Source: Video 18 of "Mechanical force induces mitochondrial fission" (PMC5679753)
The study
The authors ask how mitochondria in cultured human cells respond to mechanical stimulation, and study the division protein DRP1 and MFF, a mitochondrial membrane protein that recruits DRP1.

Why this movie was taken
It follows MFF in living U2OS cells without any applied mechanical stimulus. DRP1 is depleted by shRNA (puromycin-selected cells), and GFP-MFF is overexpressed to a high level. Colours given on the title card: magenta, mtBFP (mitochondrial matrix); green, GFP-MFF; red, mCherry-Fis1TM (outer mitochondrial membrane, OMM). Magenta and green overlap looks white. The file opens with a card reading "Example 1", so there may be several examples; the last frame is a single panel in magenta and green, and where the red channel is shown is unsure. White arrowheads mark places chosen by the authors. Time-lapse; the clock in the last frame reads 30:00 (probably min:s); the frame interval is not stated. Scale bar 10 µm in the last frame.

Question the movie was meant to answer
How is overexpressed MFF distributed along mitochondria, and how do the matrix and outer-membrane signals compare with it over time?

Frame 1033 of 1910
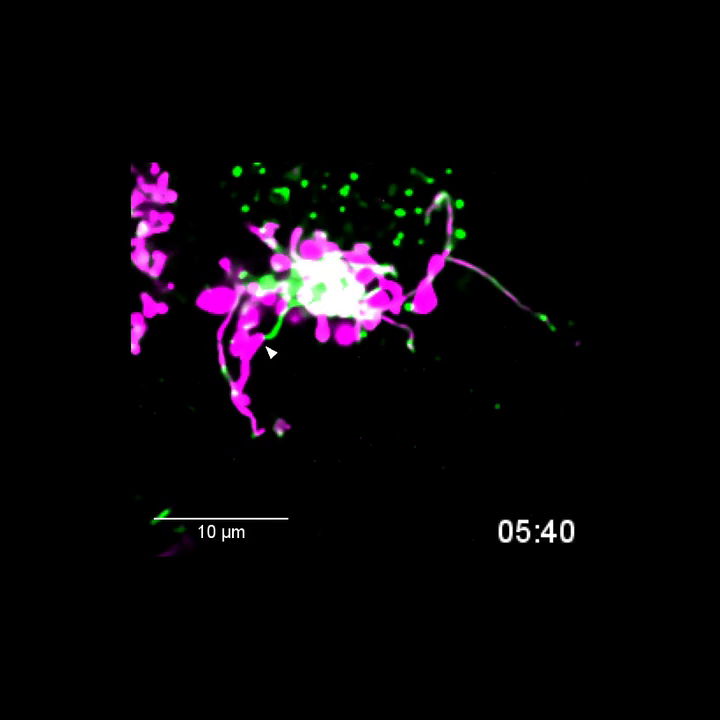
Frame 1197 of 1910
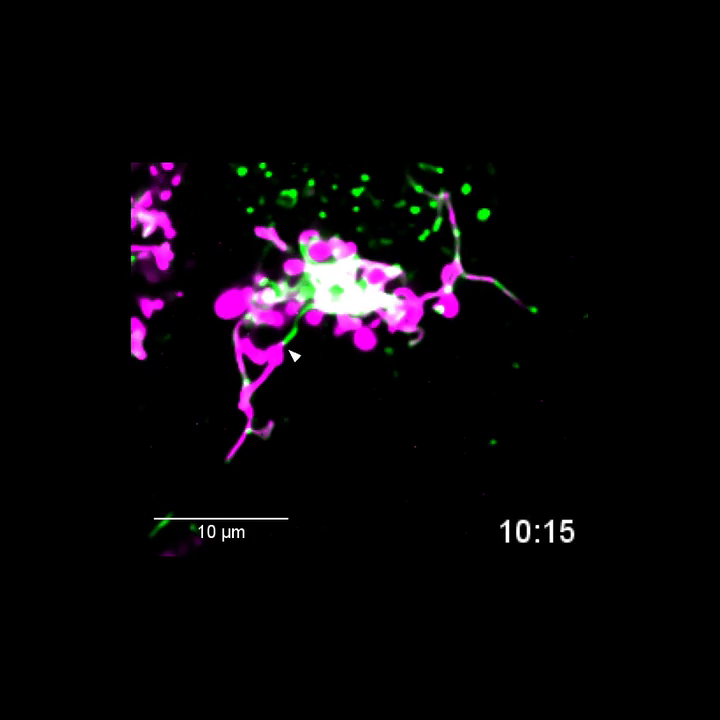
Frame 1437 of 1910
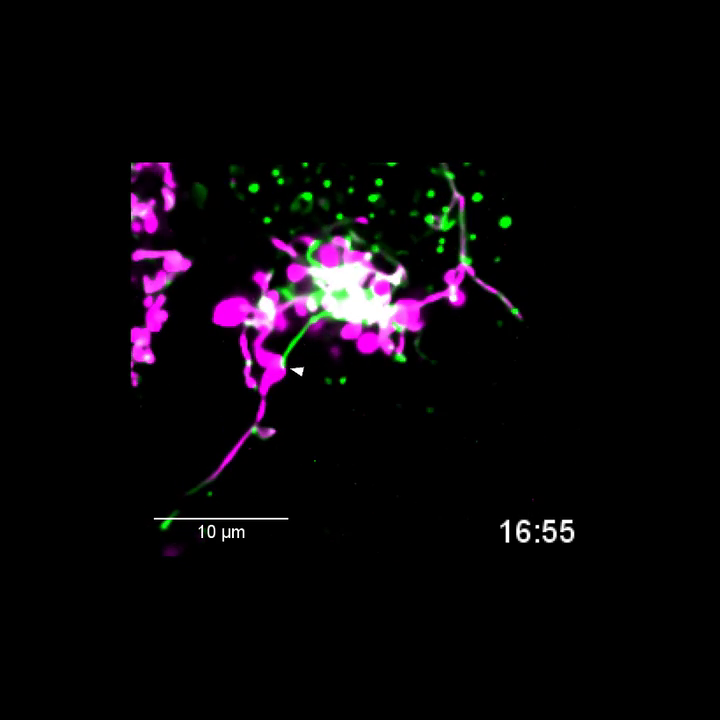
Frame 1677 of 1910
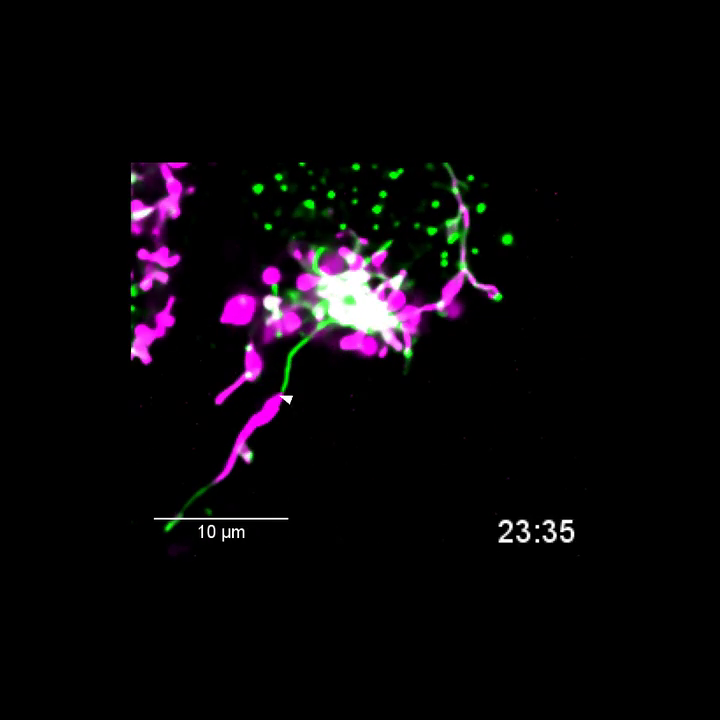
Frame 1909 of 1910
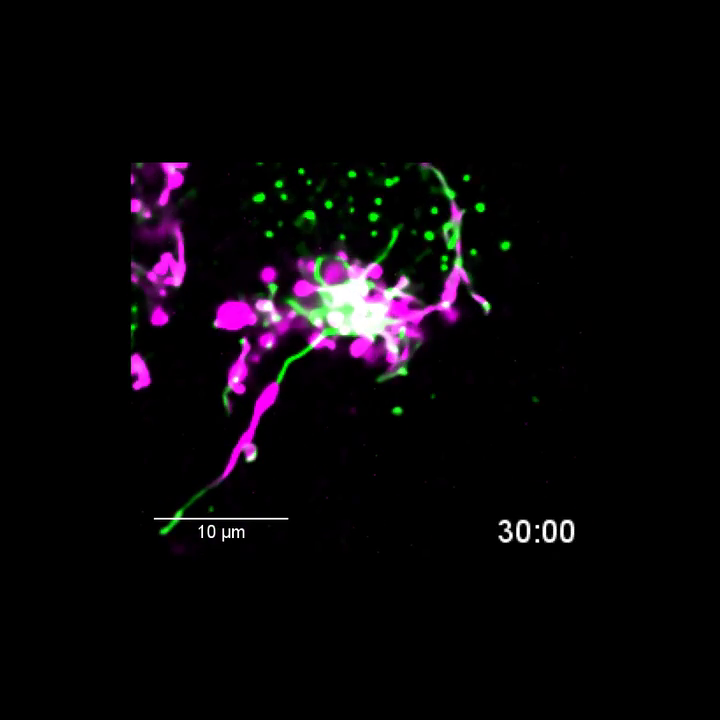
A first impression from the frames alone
An MFF-rich, matrix-poor bridge about doubles in length and persists for over 25 minutes without visible scission. Seen: from about 05:40 to 30:00 the bridge lengthens from about 3 to 6.5 µm, relaxes slightly, stays MFF-rich along its length with little mtBFP, and survives the loss of a neighbouring limb. It does not obviously dim as it lengthens. Inference: dense receptor and a narrow, matrix-poor membrane are not enough for prompt division when DRP1 is scarce. If total MFF on the bridge rises with length, new MFF must enter from the flanking membrane, so the domain would grow and not simply be stretched.

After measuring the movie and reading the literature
MFF-rich mitochondrial bridge lengthens without visible break
In one DRP1-depleted cell with excess MFF, a thin mitochondrial bridge poor in matrix signal lengthened from about 3 to 5 µm (briefly 6.6 µm) with no break seen and roughly steady MFF brightness, but a second bridge that also lengthened became dimmer, so steady MFF was found in only one of two bridges measured.

The cause of this bridge's behaviour is not tested here: there is no bleaching of the bridge, no raw intensity, no view of its upper end inside the saturated mass, and no DRP1-positive match. Repetition of steady MFF density came out against the claim, in 1 of 2 bridges only.

What is seen is one bridge in one cell. A thin GFP-MFF tubule poor in mtBFP joins the MFF-bright mass to a matrix-filled mitochondrion. Traced in all 271 decoded frames of Example 3, its exposed length is 2.99 µm at 05:40, 6.64 µm briefly at 24 min, and 5.07 µm at 30:00. The net gain is 1.7-fold. It was flat until about 12 min, and the peak coincides with arching of the lower mitochondrion. No gap appears in about 68 frames inspected, while two neighbouring matrix-filled limbs come away. A short break between decoded frames cannot be ruled out.

If a fixed amount of MFF were stretched, MFF per length should fall in proportion. The slope is -0.03, and in the 81 frames with little clipping density is 1046, 1022 and 1018 at 2.7, 4.0 and 5.4 µm. Pure stretching is unlikely, subject to denoising, bleach correction and an unknown display curve. Against a perfectly steady density, it dipped by about 20% at 21-23 min and then recovered, and the rank correlations with length are weakly negative. A spot on the bridge moved about in proportion to length, which does not favour addition at the mass. New MFF could flow in, or an already coated tubule could be uncovered; I cannot tell which.

In Example 1, where both ends are visible, the bridge also lengthens (3.6 to 5.7 µm) with no gap seen. It dims: density falls with length (rho -0.73, n=68 frames of one bridge) and total MFF rises little (slope 0.21). Bleaching may contribute. So lengthening is 2 of 2, and steady density 1 of 2. A reservoir effect could explain the difference but is untested.

The paper already reports that such tubules stay connected for minutes and attributes them to MFF overexpression (Figure 5G-H). Elongation without division when DRP1 is low and prolonged MFF-marked constrictions are also known. What is left as new is one time course of length and MFF density, with a second bridge that differs: a new case of a known kind.

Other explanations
Not mutually exclusive.
1. Pure stretching of a fixed MFF pool. Against in Example 3: slope -0.03 to -0.05, not -1. For: the fiducial spot moved in proportion to length and density dipped at 21-23 min. Probability 0.1.
2. Saturation, denoising, display curve or bleach correction hides a fall in density. For: core peaks near 245; Methods list denoising and optional bleach correction. Against: the low-clipping subset agrees and panel mean green is steady. A non-linear display cannot be excluded. Probability 0.2.
3. Only the mass edge retreats and uncovers an existing tubule. For: the upper end is always hidden. Against as the sole cause: the lower tip moves 4 µm away. Probability 0.25.
4. Overlapping tubules, or the bridge crosses the magenta body instead of joining it. For: the green line runs over the body for about 1 µm at frames 1329-1361. Against: the bridge end follows the tapered tip later, through the arching. Probability 0.12.
5. Not mitochondrial (for example ER or peroxisomal GFP-MFF). Example 3 has no OMM channel, and in Figure 5H the OMM trace of the Example 1 bridge is close to zero although the legend calls it continuous. Against: Example 1 runs tip to tip between matrix bodies. Probability 0.1.

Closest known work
Nearest: PMC5679753 (source, opened): same structures, persistence and MFF stabilisation; differs in giving no length or MFF dynamics in the passages read.
PMC10998583 (Liu et al. 2024, opened): motor force draws out thin tubules, some matrix-excluded; with DRP1 knockdown, DRP1(K38A) or MFF knockdown they still extend but few divide. Same: extension without scission when DRP1 is low. Differs: applied force, COS-7 cells, no overexpressed MFF, no MFF amount against length in the passages read.
PMC5472732 (Cho et al. 2017, opened): inner-compartment constrictions are more frequent and longer with DRP1 inhibition, and GFP-Mff sits on them. Differs: focal and repeated, not a micrometre-long growing bridge.
PMC7478960 and PMC3798195: not opened, openings seen only.
Left as new: one length and MFF-density time course for one bridge, with a second bridge that behaves differently.

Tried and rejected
Fiducial spot to tell stretching from addition at the mass: inconclusive (a check failed on a time-conversion bug and was rerun as). Traced path as proof of continuity: rejected, because a minimum-cost path always connects. Green-only length as the main measure: disturbed by magenta overlap. Bleaching control in Example 1: an isolated green spot was saturated (max 255) and its sum fell from 54271 to 37239 at frame 289, then 44348 at the end, while panel mean green did not fall steadily (19.6 to 19.7, low 17.2), so bleaching may account for part of the dimming there. Late Example 1 totals also include neighbouring out-of-focus green bodies, which inflate them. Video 7 as a DRP1-low, no-MFF control: AFM-stimulated, no MFF channel, not a match.

